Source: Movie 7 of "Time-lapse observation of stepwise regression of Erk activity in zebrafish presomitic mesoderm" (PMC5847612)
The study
The authors image Erk activity in living zebrafish embryos with a FRET biosensor to follow Erk signalling in the presomitic mesoderm (PSM), the tissue that segments into somites, in control embryos and in embryos lacking the segmentation clock genes her1 and her7.

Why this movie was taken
It is a control embryo, imaged from about the 8-somite stage at 28.5 °C, mounted laterally; used for measurements of timing and somite size. Embryos were injected with mRNA for a nuclear Erk biosensor, with or without control morpholino (which applies here is not stated). Both panels show the FRET/CFP ratio (higher = more Erk activity): left, 8-color heat map, red high to blue low; right, 3-color map, red high, white intermediate, blue low. White represents the Erk activity border. Dots (white left, green right) mark tracked cells chosen at this border. Confocal z-stacks, 5 min apart; clock in h:min. No scale bar is visible in the supplied frames.

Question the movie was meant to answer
How does the pattern of Erk activity in the PSM change over time, and where are the marked cells later, relative to the somites?

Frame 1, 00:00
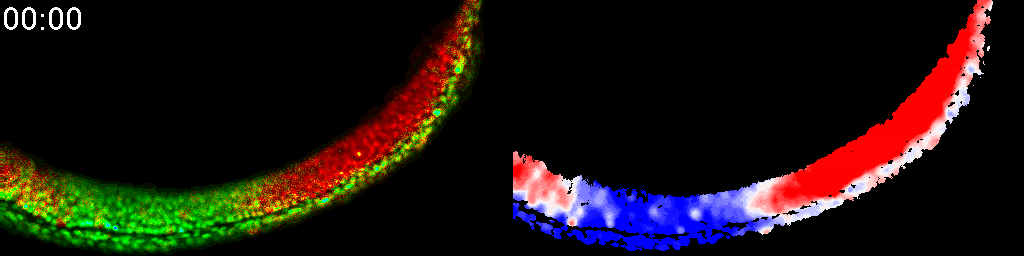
The presomitic mesoderm (PSM) is a strip of unsegmented tissue that new cells enter from the tailbud and that gives up blocks of cells anteriorly as somites. From other work, Fgf made posteriorly acts through Ras, Raf and Mek to activate Erk, which keeps PSM cells immature. As the axis elongates, cells are left progressively farther from the tailbud, lose Erk activity and become competent to segment, while the her1/her7 clock sets the rhythm. When Erk phosphorylates the nuclear biosensor, FRET rises, so the ratio reports kinase activity in each cell. The movie tests whether the Erk border retreats smoothly or in steps, and where cells marked at it end up among the somites.

At the start, the posterior PSM is strongly Erk-active almost to the tail end, and activity falls to low over a short intermediate zone, the border. The uniform high region in the three-level map may hide a gradient, since that scale saturates. Anterior to the low zone, activity rises again, probably in formed somites. The thin layer on the side away from the yolk, probably neural tissue, has lower activity than the adjoining PSM, so its intermediate values are not the PSM border. One frame cannot show movement.

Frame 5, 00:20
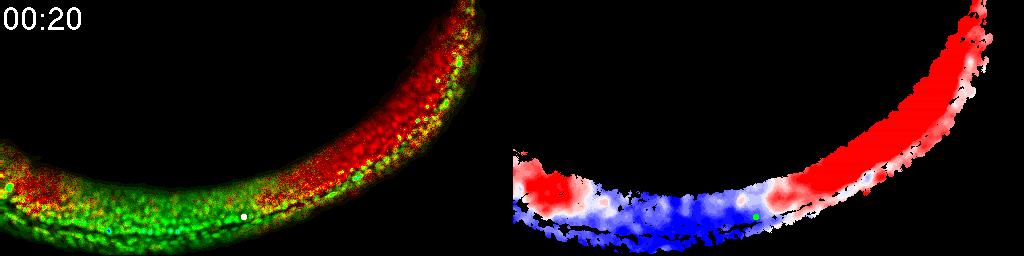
The Erk border creeps tailward over these 20 minutes by roughly a quarter to a third of a somite length, and it sharpens only on its low side. PSM cells pass from intermediate to low over a shorter distance, while the strongly active domain behind also pulls back, leaving a less active patch between the sharpened edge and the fully active PSM. So cells there are already turning Erk down rather than becoming uniformly active. The tracked cell, marked at the border at 00:05, barely moves but falls steadily to low activity by 00:20, so the border passes it because Erk drops in place. The slow advance of the low-side edge could be the quiet part of a stepwise cycle. However, a zebrafish somite takes about 30 minutes at this temperature, so slow smooth retreat is not excluded, and the strongly active edge gives no sign of a hold.

Activity also climbs anteriorly, where the probable somites form a stronger domain, perhaps through Fgf signalling separate from the tailbud gradient. The posterior neural layer rises too, and patches of the low zone become less low. Because several tissues rise together, part of this could be a general drift in the ratio.

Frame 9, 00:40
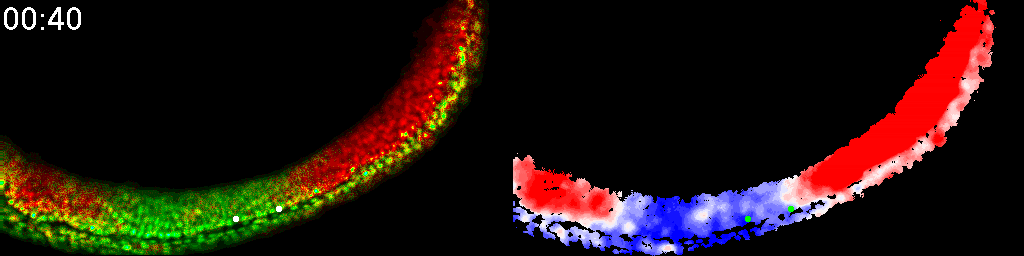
The Erk border now retreats faster on its low side, and it does so mainly because PSM cells turn Erk down where they sit. After 00:25 a block of formerly active cells posterior to the first tracked cell falls to intermediate or low activity, and the retreat continues to 00:40. That cell drifts slightly anteriorly as the border leaves it behind. A second cell, marked at the new border at 00:35, follows the first by 30 minutes, about one somite cycle, so the border has crossed one spacing between marked cells in that time. The low-side edge speeds up after its slow start, which would fit stepwise retreat, probably with Erk shut-off timed by the clock. But the strongly active edge keeps about the same pace as before, so the evidence for a step is weak, and two marked positions cannot establish periodicity.

The newly silenced cells remain less deeply low than cells further anterior, so their Erk may still be declining. Meanwhile the anterior active domain extends posteriorly, perhaps as another somite regains Erk activity. With activity falling at the border while rising anteriorly, general drift in the ratio cannot explain both changes.

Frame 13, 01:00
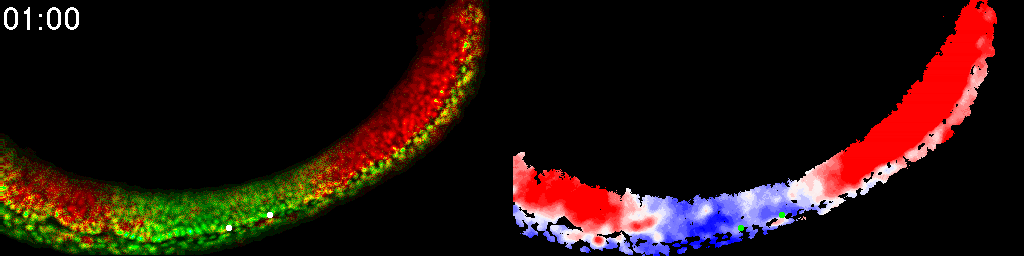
PSM cells just behind the border are losing Erk activity gradually, and the border broadens modestly as a result. Relative to the tracked cells the low-activity edge recedes about as much after 00:50 as before it, while the strongly active domain erodes a little faster, leaving a visible band of intermediate cells by 01:00. The whole transition is about as wide as it was at the start, so this is a return from the narrower border of 00:40 rather than a new state. Shut-off here looks continuous, with no hold or step. The band probably holds cells in which falling Fgf input, possibly with clock-driven inhibition of the Erk pathway, is bringing Erk down before a fuller shut-off.

The second tracked cell, at the border at 00:40, becomes clearly low. Both tracked cells drift anteriorly by about a fifth of the distance between them, at nearly constant spacing. Local stretching therefore does not separate them from the border, and most of its shift comes from Erk falling inside cells, with this drift adding a smaller part.

At the other end of the low zone, activity spreads posteriorly from the anterior domain, with a small strongly active patch by 01:00, probably in a forming or recently formed somite.

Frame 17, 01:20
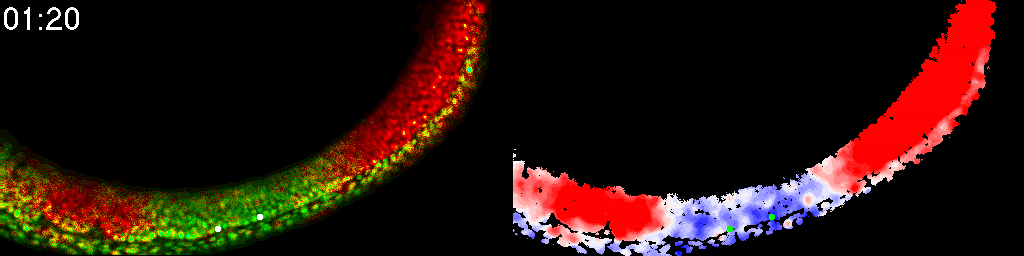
The Erk border keeps moving tailward at a steady pace, again mainly with Erk falling inside cells rather than cells being carried across it. Between 01:00 and 01:05, PSM cells in the intermediate band on the yolk side drop to low activity and the low edge there then holds. Averaged across the depth of the PSM, however, the border and the strongly active edge both go on retreating, by about half the spacing between the tracked cells over the 20 minutes. Its overall steepness hardly changes. A local jump on one side within a smooth average suggests that neighbouring cells shut Erk off in small groups at slightly different times, so this interval gives no clear clock-sized step.

At the other end, a block of tissue next to the anterior domain fills in to strong activity, distinct at 01:10 and merged by 01:20. It is about as long as the spacing between the tracked cells, so it is probably one somite regaining Erk activity. Activity fades in the most anterior tissue, suggesting somite Erk activation is transient.

Both tracked cells remain low and drift anteriorly at constant spacing, still posterior to this block.

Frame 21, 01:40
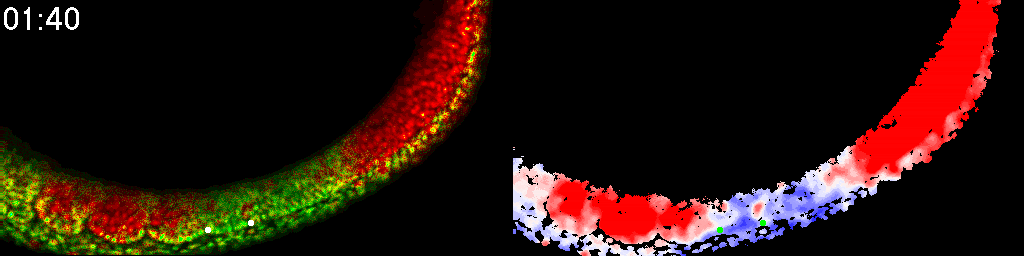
A new somite is switching Erk back on next to the two already active ones. Separated by notches along the neural side, the active blocks now read as individual somites. The third appears as patches at 01:25 and becomes strongly active by 01:40, about 25 to 30 minutes after the previous block, fitting one somite per cycle. Cells at the somite margins stay less active than those inside, so reactivation probably accompanies somite maturation. The most anterior tissue keeps fading.

The first tracked cell, marked at the Erk border at 00:05, now lies at the posterior edge of this third somite. The second lies roughly one somite length behind, suggesting that Erk-border positions foreshadow somite boundaries; it still needs a boundary to form there.

The posterior border goes on retreating, by about half a somite length relative to the tracked cells, but unevenly: low activity advances most on the neural side, while patchy intermediate activity lingers on the yolk side. This interval shows no clear step. A small active patch persists near the second cell from 01:30, perhaps a single cell with its own Erk input.

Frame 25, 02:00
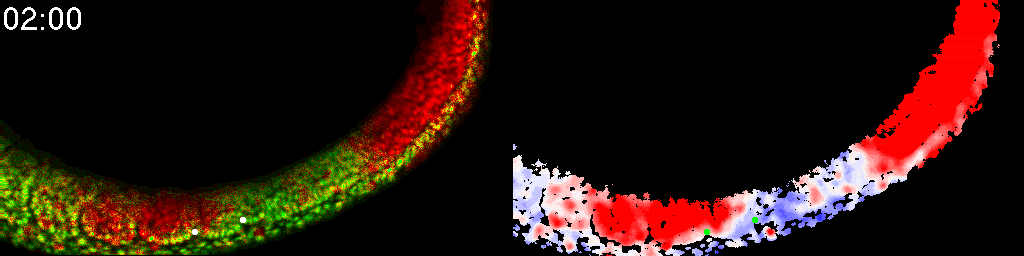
Erk is switching off both at the posterior border and in the oldest active somite, while the next segment switches it back on. At the posterior border, PSM cells lose intermediate activity in place: the band ahead of the strong domain fades by 01:50, then the shoulder beside it drops by 01:55, briefly leaving a steeper border. The boundary of low activity therefore jumps by most of a somite length within about 10 minutes, while the strongly active edge recedes more evenly, by a little over half a somite length relative to the tracked cells. This looks like a step only at the low level, where a lingering band of intermediate cells clears at once. The newly silenced cells are patchy and only mildly low, probably because shut-off is still incomplete.

Anteriorly, the oldest of the three active somites breaks into weak patches, while the next two stay strong. This strengthens the case that somite Erk activation is transient, moving tailward as somites mature.

The first tracked cell now sits at the posterior neural-side corner of the third somite, supporting a link between Erk-border position and somite boundary. Beyond it, scattered patches join into a partly active domain reaching almost to the second cell, probably the fourth block beginning reactivation. Whether a boundary forms at that cell is unresolved.

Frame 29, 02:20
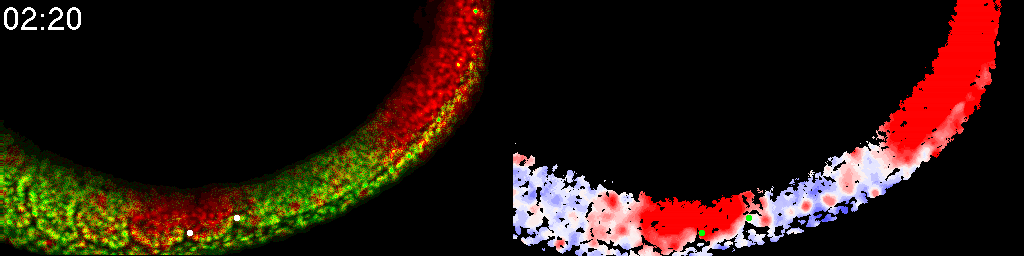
The anterior wave of Erk activity has moved on by one somite, switching on in a new block while the older one shuts down. The fourth block, only partly active at 02:00, fills in by about 02:10 and stays strong, while the second breaks into weak patches, leaving the third and fourth most active. Somite Erk activation therefore looks like a transient pulse passing through each somite in turn. In other zebrafish embryos Erk likewise switches on in the forming somite, persists in the newest one and falls in the next (PMC6337290).

The first tracked cell now lies at the notch between the third and fourth blocks. The second sits at the fourth's posterior edge, where a gap separates it from less active tissue. Cells marked at the Erk border 30 minutes apart thus end one somite apart, at or near boundaries.

Posteriorly, the strongly active PSM retreats somewhat under half a somite length. The border broadens briefly at 02:10 to 02:15, as a mildly low region ahead of it returns to intermediate activity, and narrows again by 02:20 as the cells next to the strong domain fall, leaving a detached intermediate patch. Early shut-off may therefore be reversible, although individual cells are not followed there, and this interval shows no clean step.

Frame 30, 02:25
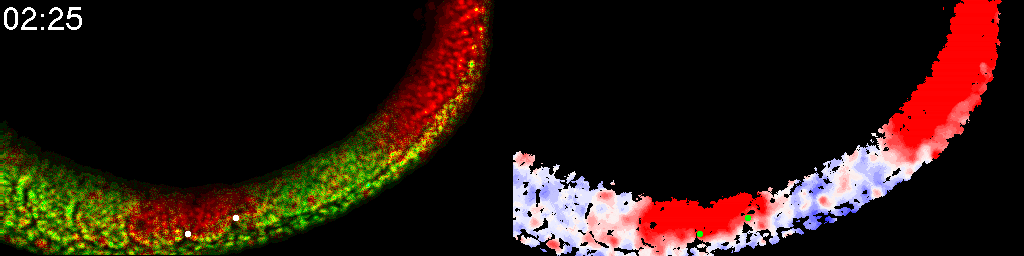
Erk reactivation is starting to spread past the second tracked cell, while residual activity in the low zone fades. At 02:20 a few patchy cells lay just posterior to that cell. By 02:25 strong activity joins across much of the gap beside it, and an intermediate fringe reaches a little further tailward. This is probably the fifth block beginning its pulse. A cleft still marks the neural side beside the cell, so it remains at a boundary even though strong activity now bridges it. That agrees with the authors' companion tracking of this same embryo, which places the two marked positions at the anterior boundaries of the 13th somite and of the forming 14th.

In the low zone, the broad intermediate patch nearer the PSM border weakens, as does one of the small active spots, while another persists. Low activity also deepens between that patch and the strongly active PSM, whose edge recedes at its usual pace, by about a sixth of a somite length in these five minutes. Shut-off is thus continuing after the rebound around 02:10, without a marked change in border steepness. Anteriorly, the second block keeps fading and the third and fourth stay strong.

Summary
PSM cells hold Erk active near the tailbud and turn it off as the axis elongates, which from other work reflects falling Fgf input and permits segmentation. Here the Erk border retreated tailward throughout, mainly because cells lost activity in place while they drifted anteriorly by about one somite length in all. Averaged across the PSM, it crossed cells at a fairly steady pace, about one tracked-cell spacing every 35 minutes. The low edge was slow until about 00:20 and faster to 00:40, jumped as a lingering intermediate band cleared at 01:45–01:55, and rebounded briefly near 02:10.

A second pattern ran anteriorly and more regularly. Somites regained Erk one after another, about every 25 minutes: the second block became distinct at 01:10, the third filled by 01:40, and the fourth by about 02:10. Each stayed active for roughly an hour; the first block faded from about 01:50 and the second from about 02:05. By 02:25 activity was reaching past the second tracked cell. The tracked cells, marked at the border at 00:05 and 00:35, passed through the low zone to the edges of active blocks, their spacing increasing only slightly, late.

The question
The movie answers this partly. The posterior Erk domain retreats tailward, clearly visible across 00:00, 00:40, 01:20, 02:00 and 02:25. The movie's legend treats the border positions at 00:05 and 00:35 as sequential shifts 30 minutes apart, and the same group reports stepwise shifts (PMC6361423). In this embryo, however, apparent steps depend on the activity level and side of the PSM followed, and the average border shows no clear 30-minute rhythm. Full clock-sized steps should have stood out; smaller or local steps could be hidden by averaging and by the smoothed, saturating display.

The marked cells finish one somite apart. By 02:20 the first lies at the notch between the third and fourth blocks, and the second at the fourth's posterior edge. Companion tracking of this same embryo places them at the anterior boundaries of the 13th and the forming 14th somite. The border therefore foreshadowed the first cell's boundary by about two hours, some four somite cycles.

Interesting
First, Erk returns in somites as a transient pulse moving tailward. Other zebrafish embryos show the same: on in the forming somite, kept in the newest, falling in the next (PMC6337290). It may accompany somite maturation, perhaps early muscle differentiation. I am confident of the pattern but not its cause. Phospho-Erk staining with muscle markers, and brief Fgf receptor or Mek inhibition after boundary formation, would test it.

Second, activity returns beside both tracked cells about 1 hour 35 to 40 minutes after border passage, suggesting a timed low-Erk interval. Yet the low zone shortens from about four somite lengths to little more than two and becomes less deeply low. The anterior neural layer rises over the same period, so ratio drift may contribute to the shallower low level, alongside real changes. With two cells, confidence is low to moderate. Tracking many cells alongside a phosphorylation-dead sensor would separate these explanations.

Third, shut-off passes through intermediate levels and seems partly to reverse near 02:10, while a few isolated spots stay active in the low zone. Commitment may therefore follow initial Erk decline, though noise or cells of other tissues could contribute. Confidence is low. Single-cell traces with timed Mek inhibition or optogenetic Erk activation could locate the commitment point.

